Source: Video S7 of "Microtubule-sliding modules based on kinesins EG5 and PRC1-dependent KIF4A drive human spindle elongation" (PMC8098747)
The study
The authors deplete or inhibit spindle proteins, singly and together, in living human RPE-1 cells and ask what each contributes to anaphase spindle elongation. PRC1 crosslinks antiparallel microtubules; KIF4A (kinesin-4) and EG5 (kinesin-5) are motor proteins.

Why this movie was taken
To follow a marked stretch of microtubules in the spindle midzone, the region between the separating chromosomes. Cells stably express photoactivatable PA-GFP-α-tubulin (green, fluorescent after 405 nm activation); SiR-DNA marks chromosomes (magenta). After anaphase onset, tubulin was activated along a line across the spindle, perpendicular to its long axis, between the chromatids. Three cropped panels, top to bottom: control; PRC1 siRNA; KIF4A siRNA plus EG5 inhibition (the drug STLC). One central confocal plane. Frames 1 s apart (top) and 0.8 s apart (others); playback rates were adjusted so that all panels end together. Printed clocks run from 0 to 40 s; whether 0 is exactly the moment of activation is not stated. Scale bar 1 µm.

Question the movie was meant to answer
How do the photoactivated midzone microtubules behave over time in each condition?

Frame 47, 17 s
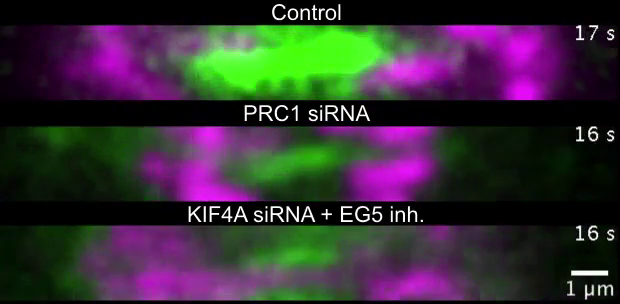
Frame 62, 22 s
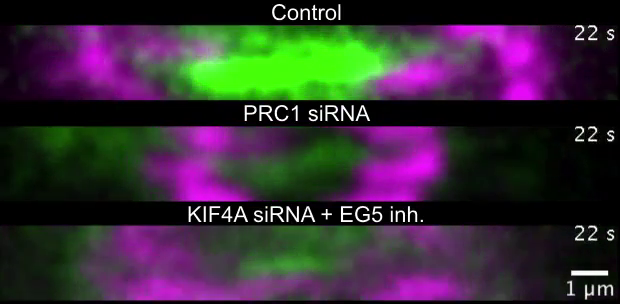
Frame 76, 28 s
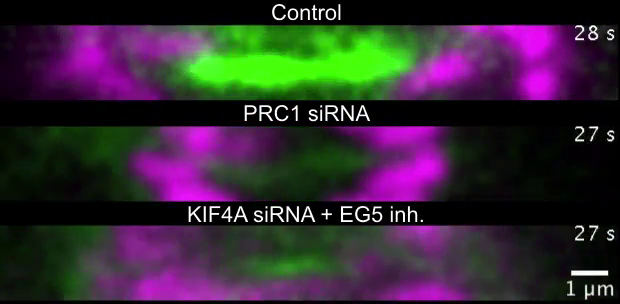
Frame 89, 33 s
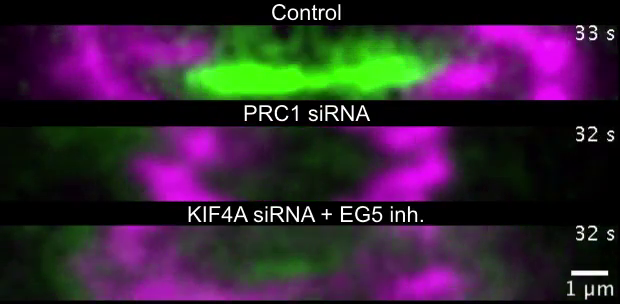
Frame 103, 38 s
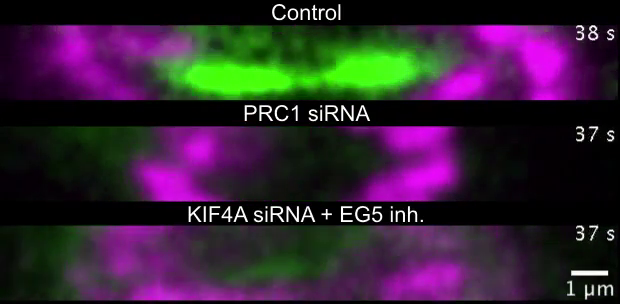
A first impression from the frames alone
Without PRC1, the marked microtubules separate more than their chromosomes do. Seen: the two foci go from just over 1 µm to about 2.7-3 µm apart between roughly 20 and 32 s, while the chromosome sets gain only a few tenths of a µm. In the control, mark lengthening and chromosome separation are both about 3.5 µm. Established: PRC1 crosslinks the bridging bundles that are thought to couple midzone sliding to kinetochore fibres. Inference: either sliding without PRC1 is partly uncoupled from the chromosomes (slippage), or marked tubulin is lost selectively from the centre and the foci only appear to move. A stripe 2.5-3 µm long should need nearly its own length of relative sliding to open a gap, and the chromosomes have not moved that far.

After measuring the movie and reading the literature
Splitting microtubule mark: fading or sliding, not settled
In one dividing human cell depleted of the crosslinker PRC1, a fading glowing stretch of microtubules splits into two spots that end up further apart than the chromosomes have moved, but tests on this movie cannot tell real sliding from faster fading of the middle.

The question is whether, without PRC1, midzone microtubules slide further than the chromosomes move, or whether the marked middle simply fades. The deciding tests are not clear, so neither is established.

Seen in the one PRC1-depleted cell of this movie: two foci go from about 0.9 µm apart at 20 s to about 2.8-3 µm at 27-32 s. The first reader understated chromosome movement: 0.87 µm for the sets and 1.25 µm in the bundle's own rows over 20-32 s. An excess of about 0.8-1.2 µm remains, peak to peak.

Evidence that peaks mislead: from 16 to 27 s the centre loses two thirds of its signal, the right flank about one third, the left flank about one fifth. The right maximum moves 0.76 µm in 1.6 s and then nearly stops. Synthetic stripes with a central hole and no motion give foci about 3 µm apart. Fitted sliding leaps from 0.6 to 2.2 µm between 20.0 and 22.4 s and then stays at 2.4-2.9 µm, unlike steady travel.

Evidence against pure fading: a fit allowing both prefers 2.4-2.6 µm of displacement since 16 s with a modest hole, and a strong hole alone fits worse. The right flank brightens between 24 and 28.8 s, although from a dip. The outer-edge test proposed by the first reader does not rescue the fading account: edges lag chromosomes after 20.8 s but not over the whole 16-32 s window, and on synthetic profiles the right-edge measure barely separates no sliding from 2.8 µm.

I favour a mixture, centre-weighted loss plus sliding roughly in step with chromosomes (0.55), over true slippage (0.2). The bundle bends and may change focus, the left focus is near background, and the control mark is saturated. A second PRC1-depleted cell (Video S6) shows no clear split, with contaminated flanks.

The paper already plots spot width and chromosome distance, their correlation with PRC1 cells on or above the line, and lower midzone stability. Mean width exceeds mean chromosome distance for PRC1, but also for EG5 inhibition and KIF4A depletion. Bridging microtubules outpacing kinetochore fibres is known in metaphase. What is left is the late split in one cell; its cause is untested and would need raw 16-bit data with kinetochore markers in many cells.

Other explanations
1) Slippage, sliding that outruns chromosomes (about 0.2). For: joint fit 2.4-2.6 µm; right-flank rise; PRC1 mean spot width about +1.55 v chromosome distance about +1.05 µm at 16 s, read by eye from Fig S7. Against: fitted displacement jumps then plateaus; left flank never rises; similar mean excess by 20 s for EG5 inhibition (about 1.5 v 1.2) and KIF4A depletion (about 1.5 v 1.1), so not PRC1-specific; PRC1-depleted points in Fig 7C lie on or above the common line.
2) Central loss with no motion (about 0.15). For: a hole alone creates two foci; static plus free hole had rms 4.3 v 4.6 for sliding at 32 s. Against: worse than sliding at 22-29 s, and a fixed 0.9 hole is worse at 28.8 s.
3) Two bundles, bending or focus change as the main cause (about 0.1; may also contribute to the others). For: segments differ in height by 10-20 px late on and the bundle turns S-shaped at frames 59-65. Against: a bridge persists until about frame 71. One plane cannot decide.
The left focus may be partly background: its level is near the outside haze, and a maximum at x about 215 exists from 18 s.

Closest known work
Nearest: PMC8098747 (source, opened): same assay, width and chromosome distance plotted, midzone stability lowered by PRC1 depletion; leaves only the late two-focus split and loss by position along the bundle as unreported. PMC9364240 (opened in part): in metaphase, bridging microtubules flux faster than k-fibre microtubules (PRC1 siRNA table row lists 1.32 and 2.23 µm/min), so differential motion is known; different stage and method. PMC13081819 (opened in part, preprint): PRC1 needed for pole-to-pole force transmission in anaphase; no photoactivated mark in the passages read. PMC8500333 (opened in part): introduction on KIF4A and midzone dynamics only. PMC7924949: abstract only. Vukušić 2017 and Mollinari 2002: cited by the source, not opened.

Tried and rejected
My first reading, that outer edges lag chromosomes and so exclude slippage: withdrawn, because the result depends on the window and the edge measure fails on synthetic profiles. My first statement that no flank rises: withdrawn for the right flank. Two-Gaussian tracking (unstable). Steepest-gradient right edge before 19 s (switches shoulder). Sliding v hole fits (partly degenerate; assume equal halves, a Gaussian hole and end-frame background). Control width as yardstick (saturated). Whole-midzone profiles in mmc7 (signal on chromosomes before activation).

